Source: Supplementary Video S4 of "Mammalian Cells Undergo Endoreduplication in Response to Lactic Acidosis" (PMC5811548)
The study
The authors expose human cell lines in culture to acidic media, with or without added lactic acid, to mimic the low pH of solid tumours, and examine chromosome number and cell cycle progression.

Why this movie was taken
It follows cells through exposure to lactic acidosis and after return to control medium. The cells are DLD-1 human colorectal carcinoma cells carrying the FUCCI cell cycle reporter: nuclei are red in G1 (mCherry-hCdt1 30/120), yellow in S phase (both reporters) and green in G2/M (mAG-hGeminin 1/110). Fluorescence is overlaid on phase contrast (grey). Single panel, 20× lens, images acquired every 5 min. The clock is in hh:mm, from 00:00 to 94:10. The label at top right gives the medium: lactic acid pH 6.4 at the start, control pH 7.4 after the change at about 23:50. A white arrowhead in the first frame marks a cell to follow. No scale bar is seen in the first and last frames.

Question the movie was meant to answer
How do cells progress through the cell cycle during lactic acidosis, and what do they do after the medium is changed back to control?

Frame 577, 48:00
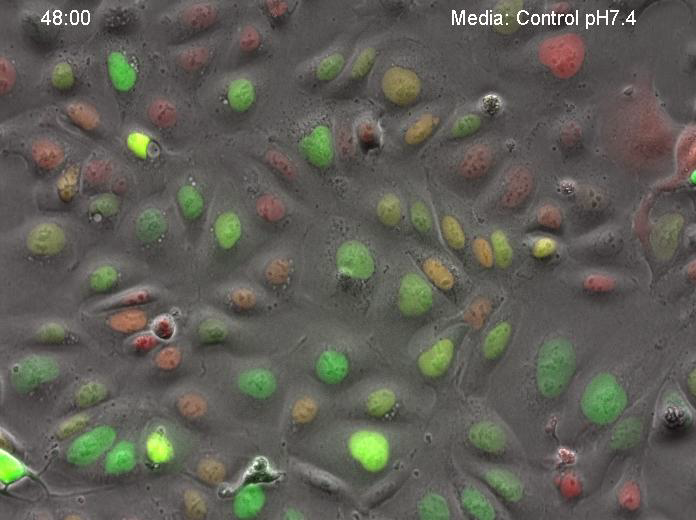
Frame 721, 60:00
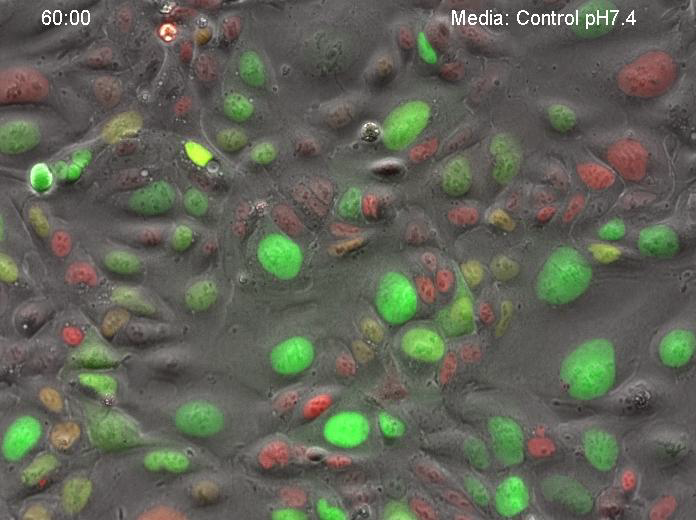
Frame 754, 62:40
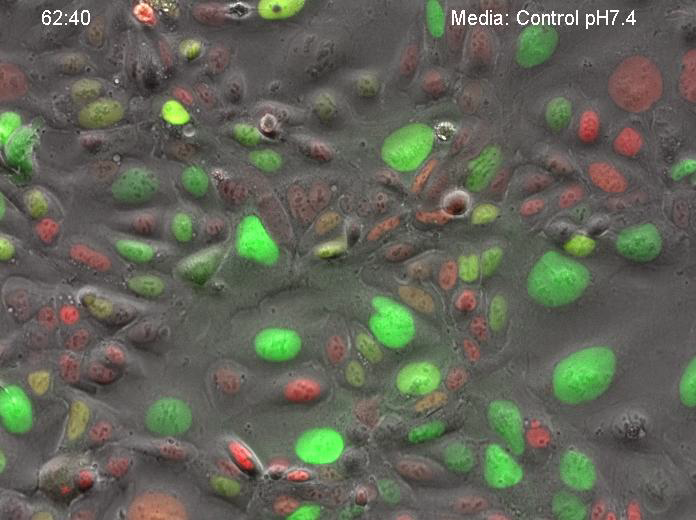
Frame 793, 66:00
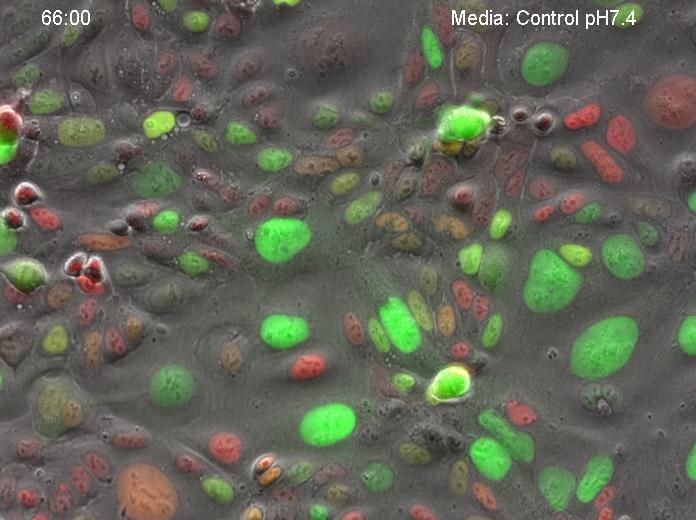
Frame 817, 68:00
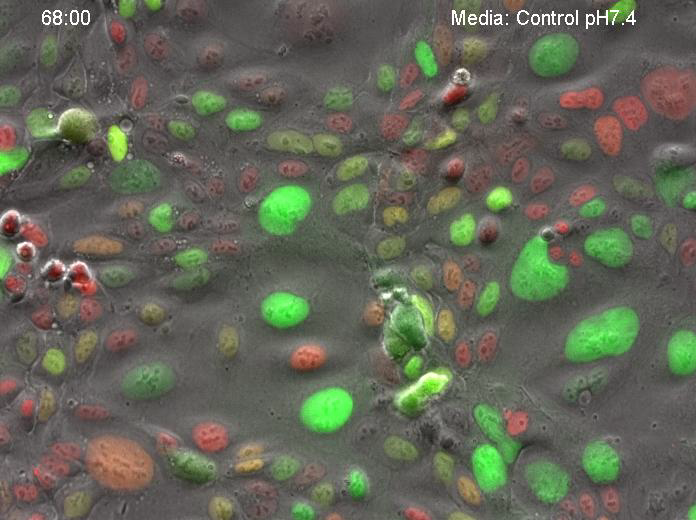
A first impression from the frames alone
A lineage that rounds and divides with hCdt1 on throughout and no visible hGeminin. At least five times (about 47:30-48:50, 61:30, 72:00-73:20, 79:00-80:20, 81:00), a cell showing only hCdt1 lets the reporter spread through its body, rounds and leaves two bright hCdt1 bodies. FUCCI logic requires hCdt1 to fall in S phase and hGeminin to rise, so both halves of the readout fail. The events stay in one neighbourhood and were already very bright in hCdt1 at the medium change, which suggests a clone. Losing the hGeminin transgene explains only half. Very high hCdt1 expression that swamps SCF-Skp2, or a fault in Cdt1 proteolysis itself, would explain the rest. If endogenous Cdt1 is also stabilised, these cells would be prone to re-replication, which is a separate possible route to large nuclei.

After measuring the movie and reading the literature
Bright-red FUCCI cells divide with faint hidden green
In one small family, cells that look permanently red ("G1") divide five times while red, but a weak green signal is present before the divisions and gone after them, so the green half of the cell cycle marker is faint rather than absent, and red-positive divisions also occur in an untreated control culture.

The tests that would settle the cause, raw channels, DNA content, endogenous Cdt1 and reporter copy number, cannot be run on this movie. What can be tested is whether the cells divide, whether red falls, and whether green is absent.

They divide. I followed one mother, both daughters and two granddaughters through five of five divisions between 48:50 and about 80:50; each loses its nuclear boundary, rounds and gives two nuclei. A sixth cell leaves view before its outcome. Red does not fall substantially in any of the five; the largest dip is about 5%, in d1.

Green is faint, not absent. With the grey phase image subtracted, it climbs through all five cycles to about 4-12 grey levels and is about zero in the daughters of all five. A large red neighbour that never divides also drifts to about 4, so the rise is above this control in four of five; d1's rests on its rounded frame, its colour and the reset. Equally bright red nuclei in G1 and at birth have green near zero, so this is not red leakage, and newborn daughters lose green while undivided sisters beside them keep it. This meets one of the first reader's own refutation criteria.

Red-positive mitosis is not confined to this family or to acid-treated cultures. In the untreated control movie a huge orange cell divides in three with red on, and the paper's own example cell is yellow-orange at division (Fig. 4a). S5 gives one more. Those cells show stronger green than this family. Automatic red-to-green tracks keep a median 78-88% of peak red, but 43 of 204 fall below half, they were not hand-checked, and some stop in S phase, when red is expected.

The most economical reading is at the level of the reporter: a first-generation hCdt1 fragment, answering to SCF-Skp2 alone (PMC10958192), is incompletely cleared in many cells of this lentivirally transduced line, and this family also has dim hGeminin. Whether high transgene dose or weak line-wide clearance is responsible is untested; retention in cells of ordinary brightness speaks against dose alone. A fault in endogenous Cdt1 is not excluded, but unrelated cells behave similarly and nuclear size does not grow over two generations.

The passages of the paper that I read do not discuss this, though Fig. 4a shows it. What remains new is one worked example. In these movies, red alone does not prove G1 and yellow alone does not prove S phase. The authors' criterion for endoreduplication, green to red without rounding, does not depend on it.

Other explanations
1. Lineage-specific fault in Cdt1 proteolysis reaching endogenous Cdt1. For: red does not fall, 5 of 5. Against: red-positive mitosis also in unrelated S1 and S5 cells; the probe reports SCF-Skp2 only, while endogenous Cdt1 is also removed via PCNA/CRL4-Cdt2 (abstract); pre-mitotic nuclear area does not grow over two generations (about 1600 px in M, 1120-1190 in gA, gB). Not tested directly. About 4%.
2. Loss of the hGeminin transgene in the family. Against: green above control in 4 of 5 cycles and reset in 5 of 5. About 3%, because the signal is faint.
3. Green rise is out-of-focus haze or display change. For: the non-dividing neighbour drifts to about 4. Against: 4 of 5 exceed it, and green drops to about 0 in newborn daughters while undivided sisters beside them keep 5-8 (frames 883-901). About 8%.
4. Red leakage or saturation makes the orange. Against: brightest red nuclei have green about 0. About 2%.
5. Fragmentation or death rather than division. Against: paired nuclei persist, some divide again. Below 1%.
6. Lactic acidosis is required. Against: S1 is control medium (one clear division measured). Whether acidosis changes its frequency was not tested.

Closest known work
Nearest opened: PMC10958192. Original Fucci's hCdt1(30/120) is an SCF-Skp2 substrate that marks the G1-to-S transition but not the others well; yellow cells in its SA version had 2-4C DNA. Same: probe fragment, double-positive cells up to 4C. Differs: HeLa, other fluorophores; no lineage dividing red is described in the passages read.
PMC11564245 (opened): original FUCCI mice had variable reporter expression from random transgenesis. Same: uneven expression. Differs: mouse/endothelial; no red mitoses in the passages read.
PMC8155957 (abstract only): endogenous Cdt1 is degraded in S phase through PCNA and CRL4-Cdt2.
PMC12580303 (abstract only): guide to cell cycle reporters; not opened, may already state this limit.
Left as new: only the worked example of one DLD-1 family, five divisions, red almost throughout.

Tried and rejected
Free nearest-neighbour tracking swapped sisters (d1/d2; gA and gB became one path), so tracks were rebuilt on hand-read anchors. The d1 red plateau as a sign of partial S-phase degradation: not specific, the non-dividing giant also plateaus. The giant's late red doubling: merge artefact. The green channel view alone hides faint hGeminin under the grey phase image; channel subtraction was needed.

